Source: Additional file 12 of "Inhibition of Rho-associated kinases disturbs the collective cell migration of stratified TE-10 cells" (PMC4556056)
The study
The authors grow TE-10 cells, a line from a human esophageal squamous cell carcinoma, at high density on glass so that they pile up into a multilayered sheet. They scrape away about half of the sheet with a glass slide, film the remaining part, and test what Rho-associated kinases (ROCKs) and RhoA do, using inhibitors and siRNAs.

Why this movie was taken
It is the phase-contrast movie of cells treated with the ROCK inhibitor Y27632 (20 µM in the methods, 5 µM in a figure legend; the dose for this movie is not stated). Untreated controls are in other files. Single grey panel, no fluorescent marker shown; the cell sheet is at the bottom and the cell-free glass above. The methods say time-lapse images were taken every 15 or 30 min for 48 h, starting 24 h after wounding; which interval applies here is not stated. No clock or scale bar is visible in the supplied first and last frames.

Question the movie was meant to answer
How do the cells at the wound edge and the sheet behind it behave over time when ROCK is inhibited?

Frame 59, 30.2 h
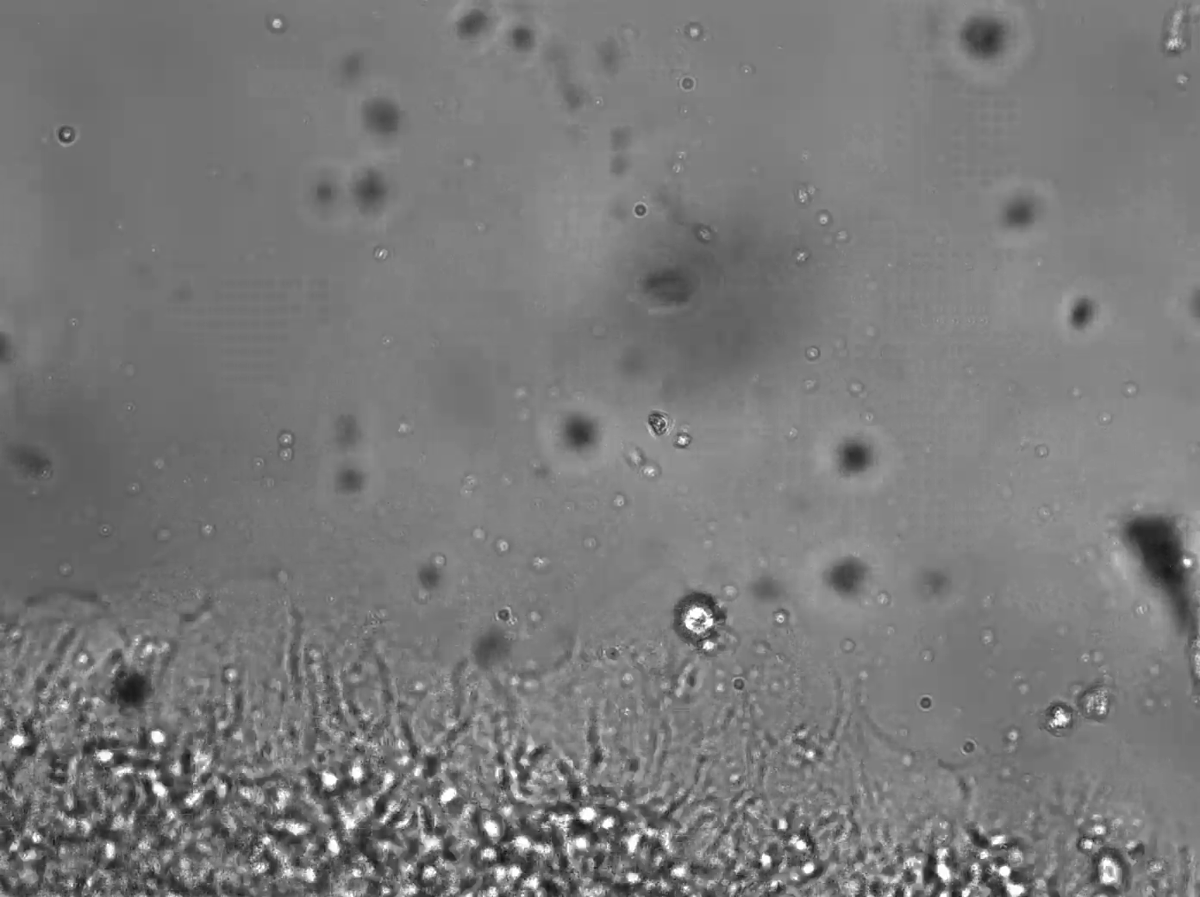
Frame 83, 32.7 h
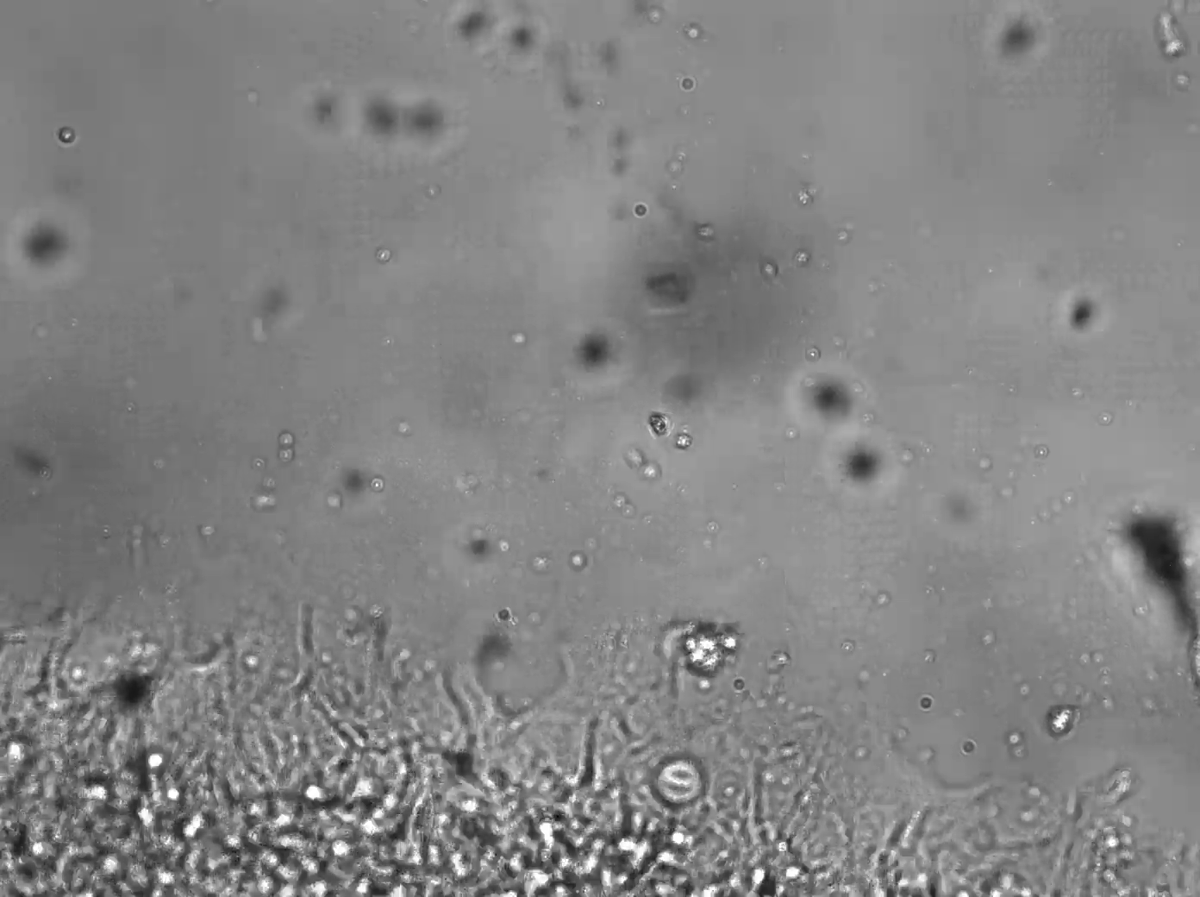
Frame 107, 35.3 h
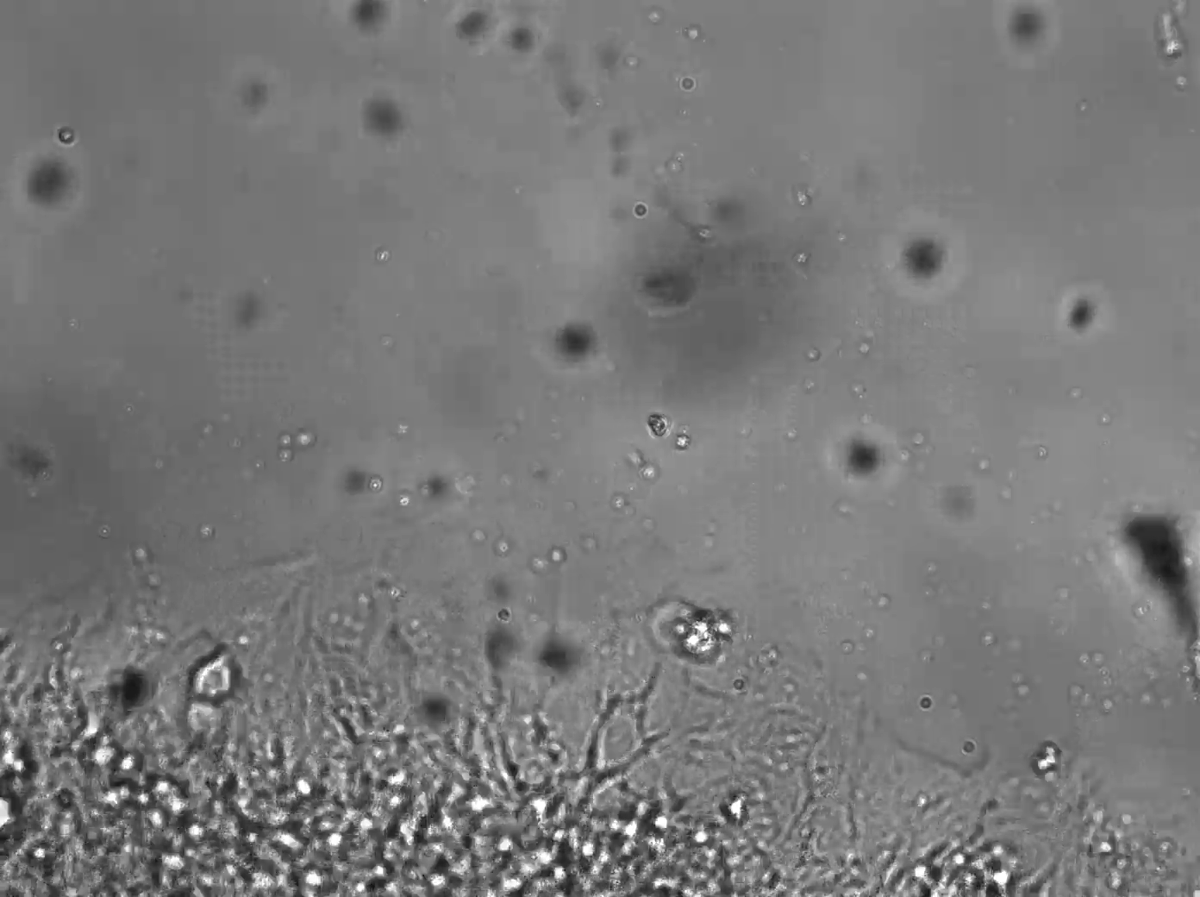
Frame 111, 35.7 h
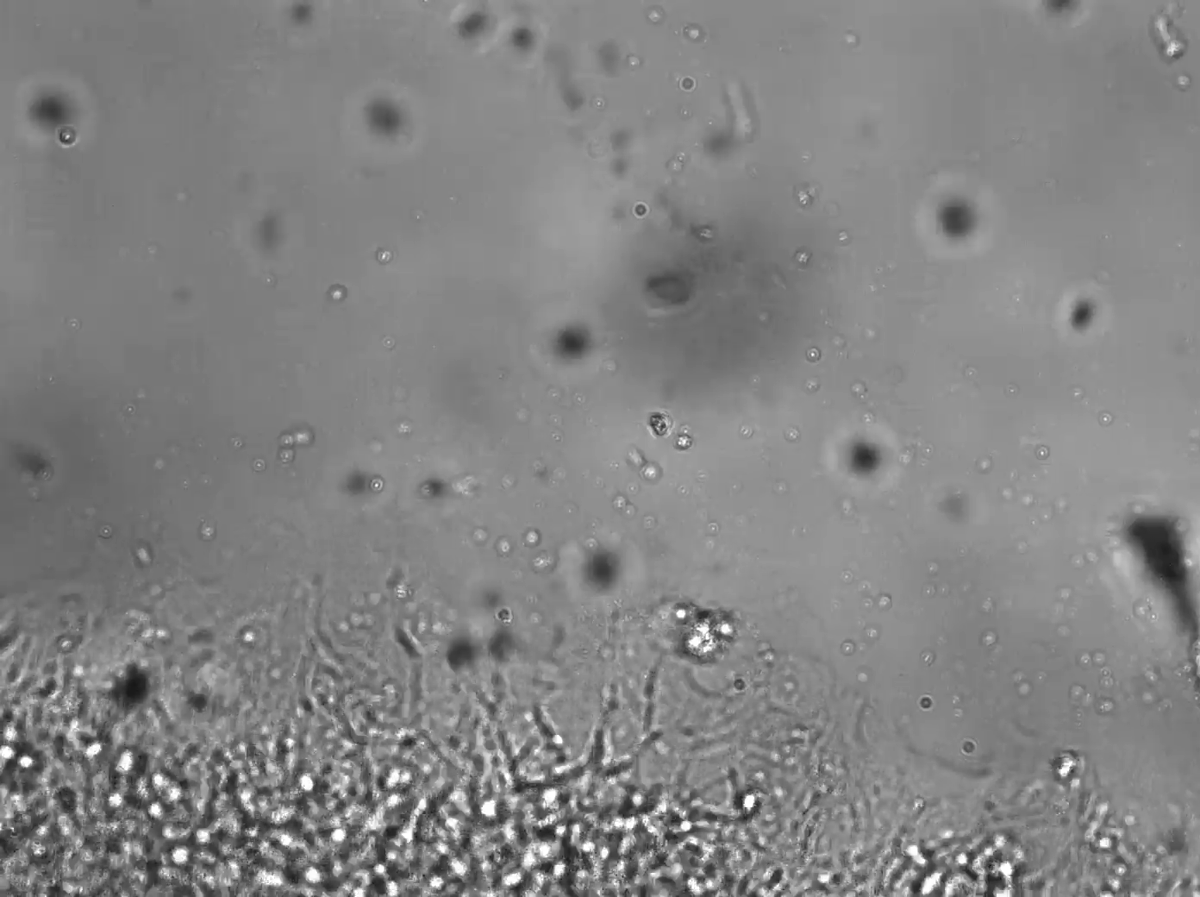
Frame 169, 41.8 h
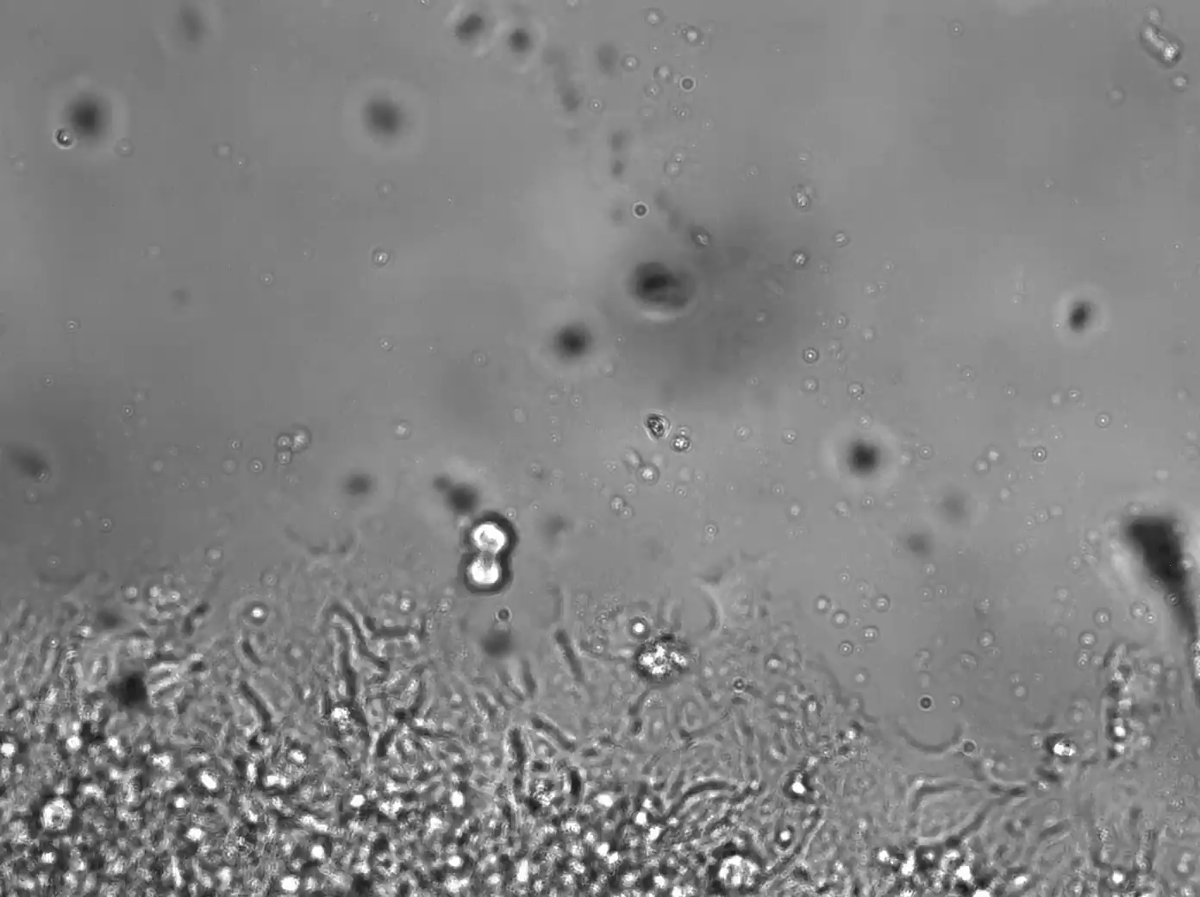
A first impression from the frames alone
The thick layer retreats while the thin margin gains ground, so the multilayer may be destratifying into a monolayer. Seen: the textured margin moves outward over 48 h while the refractile boundary moves backward. The right half loses its crowd first, by about 32 h. By 70-72 h large flat polygonal cells occupy former crowd territory. A sheet that is only slowed should keep its profile, but here the two boundaries move in opposite directions. Inference: with ROCK inhibited, upper-layer cells may insert into the basal layer and feed the margin, or basal cells may stretch as cortical tension falls. The background does not say what happens to layering. Focus and cell loss could contribute.

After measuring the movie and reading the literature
Piled-up cells thin while their edge creeps forward
In one filmed field of drug-treated cancer cells, the thin edge of the sheet creeps forward while the piled-up part behind it thins and its border slips back by about one nuclear width late in the film; one untreated field shows the same pattern on a small part of its border, so the drug is not shown to be the cause.

Three things first. There is one Y27632 field, so the drug as cause is untested. No cell was followed between layers and mitoses were not counted, so the mechanism is untested. And a control field shows the same pattern on part of its border.

The divergence itself is real in this field, but small and late. After correcting 17 px of drift, weak phase texture, which marks the margin, advances 75-115 px while the most refractile texture goes back 15-49 px. Additional file 13 shows the same field with H2B-GFP nuclei. Scaled to the measured dimming of single nuclei (x0.59), the border at three nuclear equivalents goes back in 13 of 14 columns (mean 37 px, just over one nuclear width), and at two in 11 of 16 (21 px). At 1.5 it is unmoved. Hardly any of this occurs before 48 h, and the phase speckle border is still unmoved on average at 56-60 h. The right half does not lose its crowd by 32 h (1 of 4 columns), and some measures there go forward.

In controls, corrected GFP contours advance 122-193 px on average, but 2-4 of 23 columns go back at two to three nuclear equivalents, and in the raw right-hand band the front advances while the bright contour retreats 463 to 541 px. Control and HA1077 phase contours advance 95-312 and 53-61 px, but only at thresholds at which the main movie also advances, so that comparison is weak.

The border mostly goes back without the cells being pulled back: nuclei near the front move forward and crowd patches are near stationary. However, tracked nuclei in several strips after 57 h move back about 1 px/h, so late contraction may supply a good part. Corrected total GFP ends at 0.93, while the bottom strip dims in 14 of 16 columns (median 0.75). The best reading is thinning in place, a margin that spreads and divides without being replenished from behind. Cell loss and focus change remain possible contributors. It does not become a monolayer: a crowd remains at the bottom of the frame.

The paper plots both borders. In Fig. 3a, Y27632 leaves the leading edge at about 70% and the stratified margin at about 45% of control, both still forward. A widening thin zone is therefore already in print; what is left is a slight retreat in one corner field. The nearest mechanism paper opened, PMC5927524, found that Y27632 blocks layer intercalation in zebrafish wounds, against the first reader's idea. Z-stacks of several treated and control fields would decide it.

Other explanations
1. Upper cells insert into the basal layer because ROCK is off (first reader): about 10%. For: corrected GFP total nearly kept while depth falls. Against: 0 insertions seen (not specifically searched for); in zebrafish Y27632 blocks radial intercalation and flattening (PMC5927524); HA1077 field shows no retreat at the thresholds used.
2. Backward movement of the crowd: about 20% as main cause of the late retreat. For: retreat is late, and nuclei tracked after 57 h go back 1.17 +/- 0.38 px/h (n 20, 25% forward, y 780-830) and 0.60 +/- 0.38 (n 13, y 730-780) and 1.25 +/- 0.66 (n 5, y 600-680), worth roughly 10-17 px. Against: y 680-730 goes +0.54 +/- 0.44 (n 12); patch correlation -0.94 +/- 0.55 and -0.32 +/- 0.49, not clearly different from zero.
3. Loss of upper cells: about 20% as a substantial contributor. For: cell-sized out-of-focus floaters throughout. Against: corrected total falls only about 7%, though division could mask loss.
4. Dimming, focus or stage drift alone: about 10%. Drift is corrected; debris contrast has no one-way trend, though some marks get covered; small focus change not excluded.
5. Uneven sheet geometry independent of the drug: about 50% that it explains why this field differs from controls. For: this field is near the sheet's corner, and the control's right-hand band shows the same local pattern.
Rivals overlap; figures do not sum to 100%.

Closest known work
PMC4556056 (source, opened): same cells, drug and two borders; reports the stratified margin slowed to about 45% of control. Left as new: in one field it goes slightly backward, late, and the rear thins.
PMC5927524 (opened, keyword passages): adult zebrafish wounds; multilayered epidermis thins by radial intercalation and flattening to feed the sheet, and Y27632 blocks both. Same: layer reduction feeding a wound margin, and the drug. Differs: opposite direction, in vivo.
PMC6934852 and PMC4865533 (openings only) and PMC2780731 (opening only): ROCK blockade reducing keratinocyte migration, radial intercalation in frog epiboly, ROCK1/2 in keratinocyte differentiation. Not opened; leads only.

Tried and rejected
The single-threshold front finder caught static debris near y 465-475; dropped for per-column contours. Raw GFP thresholds gave a larger apparent retreat (50 counts: 716 to 808 px) but single nuclei dim by 41%, so they were not used. Track-based brightness decay was not used for correction because surviving tracks are biased by the contrast threshold; it gave milder dimming (0.97 margin, 0.62-0.67 crowd), which would make the retreat larger. Mitoses were not counted. Two scripts failed without results, replaced by a check. My first version said that no control retreats; the control's right-hand band does, and that is now stated.

